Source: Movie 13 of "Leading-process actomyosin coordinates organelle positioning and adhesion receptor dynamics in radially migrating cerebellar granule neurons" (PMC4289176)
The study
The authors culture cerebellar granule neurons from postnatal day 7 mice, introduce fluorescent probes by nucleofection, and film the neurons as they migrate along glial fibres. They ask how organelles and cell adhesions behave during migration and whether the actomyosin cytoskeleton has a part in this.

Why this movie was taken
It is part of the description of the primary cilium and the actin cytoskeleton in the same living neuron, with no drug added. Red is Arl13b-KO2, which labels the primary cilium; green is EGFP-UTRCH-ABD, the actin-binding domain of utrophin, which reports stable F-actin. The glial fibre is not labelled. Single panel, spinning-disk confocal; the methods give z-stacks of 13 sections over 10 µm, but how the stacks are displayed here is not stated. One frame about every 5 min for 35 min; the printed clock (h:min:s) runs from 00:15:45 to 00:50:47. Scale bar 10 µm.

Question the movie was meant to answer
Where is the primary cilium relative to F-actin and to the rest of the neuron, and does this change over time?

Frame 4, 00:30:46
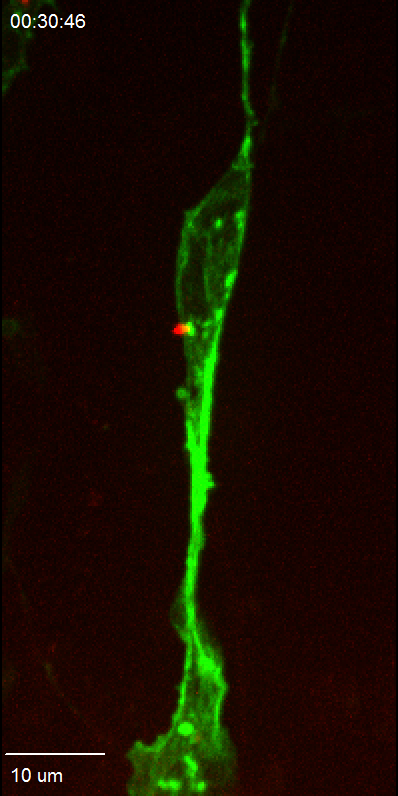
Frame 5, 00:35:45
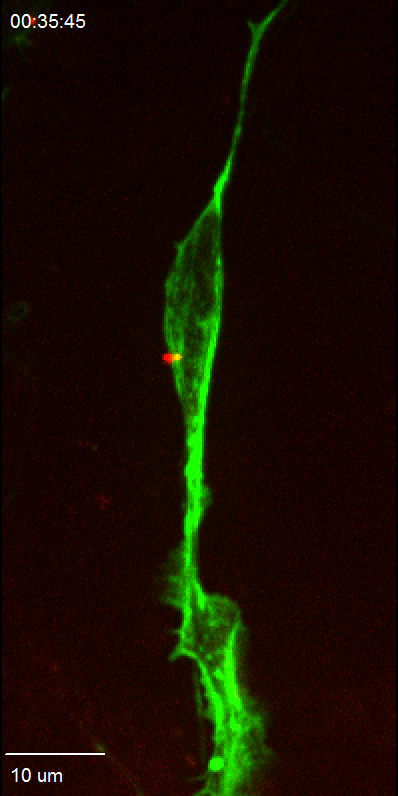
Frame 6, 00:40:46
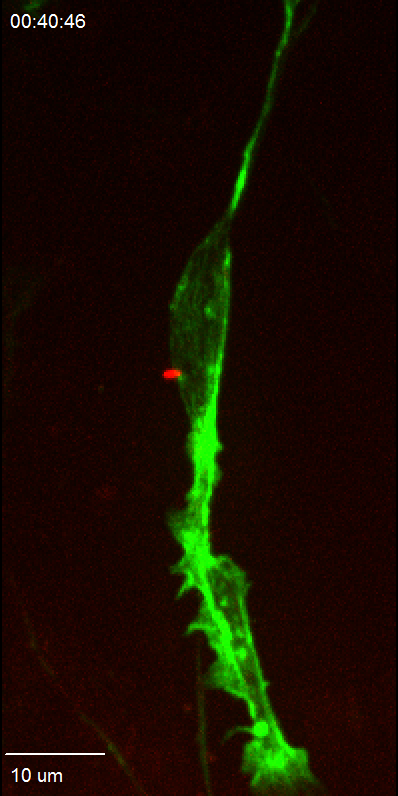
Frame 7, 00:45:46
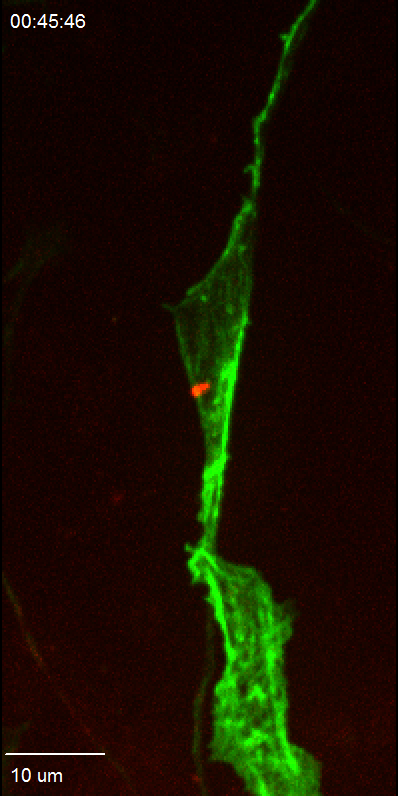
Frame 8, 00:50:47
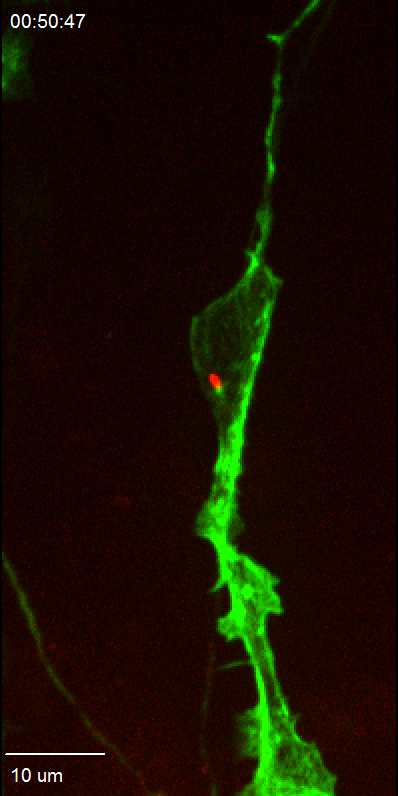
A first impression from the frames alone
F-actin may alternate between the proximal process and the distal sheet. Seen: the segment ahead of the soma is thick and bright at 30:46, 40:46 and 50:47 and thinner at 35:45 and 45:46. The distal veil is broader at 35:45 and broadest at 45:46, when the proximal segment is thin, and it is narrowed or collapsed midway at 50:47, when the proximal segment thickens again. The notes describe each change but not their opposite phase. Inference: a limited pool of stable F-actin or its regulators may be shared between a contractile proximal zone and a spreading distal zone, or actin may move between them as the cell switches from gripping to pulling. The apparent two-frame period sits at the sampling limit, so the true rhythm could be faster.

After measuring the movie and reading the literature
Bright actin near soma when tip sheet shrinks
In the last five frames of one migrating neuron, the stretch just ahead of the cell body tends to be thicker and brighter when the sheet at the far end of its leading process is narrower, but one short, slowly sampled and cropped film cannot show a rhythm or a transfer of actin between the two places.

The tests this idea most needs could not be run: raw stacks with the tip in view, fast sampling, inhibitors and photoactivation. The cause is therefore untested.

A migrating granule neuron has an actin-rich stretch just ahead of its cell body and a spreading sheet at the far end of its leading process. The first reader proposed that they take turns. In this one neuron the near stretch is brighter and thicker at frames 4, 6 and 8 than at 5 and 7, in 32 of 35 zone choices. The sheet is widest at frame 7 and narrower at 8. In a fixed window the zones move oppositely in 5 of 7 steps, r = -0.74, p 0.02.

The far half is weaker. In windows moving with the cell, distal signal alternates in 6 of 15 and width in 10 of 15; otherwise signal rises through frame 6. In fixed windows both zones alternate for 4 of 11 boundaries, near the sheet's rear edge, where movement of that edge shifts signal between zones. Such a pattern arises by chance in about 4% of preselected runs of five noisy frames, and 10% when any five of eight may be chosen. A two-frame period cannot be resolved at this sampling.

Sheet gains are about four times near-zone losses, and 1.6-2.3 times once the mid-process is included. Saturation, a cut tip and an unstated projection prevent a true mass balance. Focus proxies are steady.

Five other movies give 45 opposite-sign steps of 97. Movie 14, seven Lifeact frames, is clearly inverse, mainly through one event; Movie 21 is weakly inverse; Movie 25 has the opposite sign. Movies 2 and 3 are poor tests because the window misses all or part of the tip sheet.

The paper's Fig. 5B kymograph ends at frame 6. It plots one swing, with a bright band ahead of the soma at 40:46 and a shorter process, but the passages read do not discuss it. The nearest opened work describes waves from the neurite base with growth-cone retraction then spreading in hippocampal neurons; cortical neurons show related oscillations.

The most likely reading is irregular sheet movement and proximal change in a short film. Mechanical coupling remains possible; a limited actin pool is unsupported. I claim nothing beyond this neuron.

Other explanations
(1) Mechanical coupling: proximal/mid contraction narrows or draws back the sheet, which spreads on release (about 25%). For: at frame 6 the sheet narrows and a small tip is inside the field while mid-process gains 1023; at frame 8 mid gains 1046 and distal falls 1922; Movie 14 is inverse. Against: 45 of 97 opposite-sign steps elsewhere; no force, drug or tracked wave. Cause untested.
(2) Exchange of a limited F-actin or regulator pool, the reader's inference (about 5%). For: near plus mid against far gives step r -0.90 at boundary 600 px. Against: that boundary lies on the sheet's rear edge, where edge movement itself gives a negative r; totals are not conserved; UTRCH reports filaments, not monomer; Movie 25 has the opposite sign (0.36 to 0.49).
(3) Display artefact alone: saturation, focus, drift or cropping (about 10%). For: saturation, cut tip, unresolved drift. Against: the shape changes are plain by eye and sharpness is flat.
(4) Lockstep with the two-stroke soma cycle: not supported. Cilium steps in frames 2-7 are +39, +39, +29, +16, +16 px, then -9 px, with no two-frame alternation (uncorrected for drift).

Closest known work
NEAREST, opened in passages: PMC5741660. Actin waves leave the neurite base; the growth cone retracts 15-20 um to meet the wave, then merges, enlarges and advances; myosin II inhibition abolishes the retraction. Same: near F-actin linked with far retraction and spreading. Differs: hippocampal neurites, tracked waves. Left as new: only a possible counterpart in one migrating granule neuron, without a tracked wave.
PMC13538037 (opened in passages): soma-initiated actin oscillations; neurites retract as a wave forms and the tip becomes active when it arrives; 2.6 waves/h. Differs: unpolarised cortical neurons, slower than the apparent 10 min here.
PMC6893363 (opened in passages): photoactivated utrophin/Lifeact signal moves from soma to growth cones. Differs: DIV1 hippocampal neurons, no alternation of two zones of a leading process.
PMC7490296 (opened in passages): review; granule-cell traction at the growth cone, contraction centre in the proximal process, forces switched alternately, mechanism of switching unknown. Same cell type and zones; force, not F-actin antiphase.
Not opened, abstracts only: PMC10924819, PMC5372798, PMC11790904.

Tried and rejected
Drift by background registration: best r 0.20-0.28, not trusted. Connected-component kymographs of other movies merged neighbours, discarded. Traced-path measurements used soma fronts placed by eye.
Step r for sum/width: Movie 2 -0.08/0.05; Movie 21 -0.33/-0.39 (p 0.14/0.11); Movie 25 0.36/0.49; Movie 14 -0.84/-0.97 (p 0.03/0.007; detrended -0.73/-0.94, p 0.10/0.02); Movie 3 0.05/-0.21 (p 0.63/0.09).
Results that could favour an inverse relation and were not accepted: Movie 2 raw width r -0.48, more negative than all circular shifts, but a slow trend (high-pass -0.14, fraction 0.21) in a mid-process window; Movie 3 detrended -0.70/-0.64 (shuffle p<0.001), but raw circular-shift width r 0.04 and high-pass -0.26 (fraction 0.05); Movie 21 detrended -0.57/-0.67 (p 0.013/0.002), but high-pass width -0.33 (fraction 0.09) and its tip is dim or leaves view.
Two-frame rhythm: high-pass lag-2 autocorrelation of proximal width is -0.14, -0.06, -0.11 in Movies 2, 21, 3. Movie 25 has lag-1 -0.51 and lag-2 0.25 but its two zones move together. Proximal sum reverses at every step in Movie 14 (5 of 5), though its last three values are almost equal (182.8, 181.5, 184.6), and in 78% of steps in Movie 25 (random 67%). Not accepted as a rhythm.

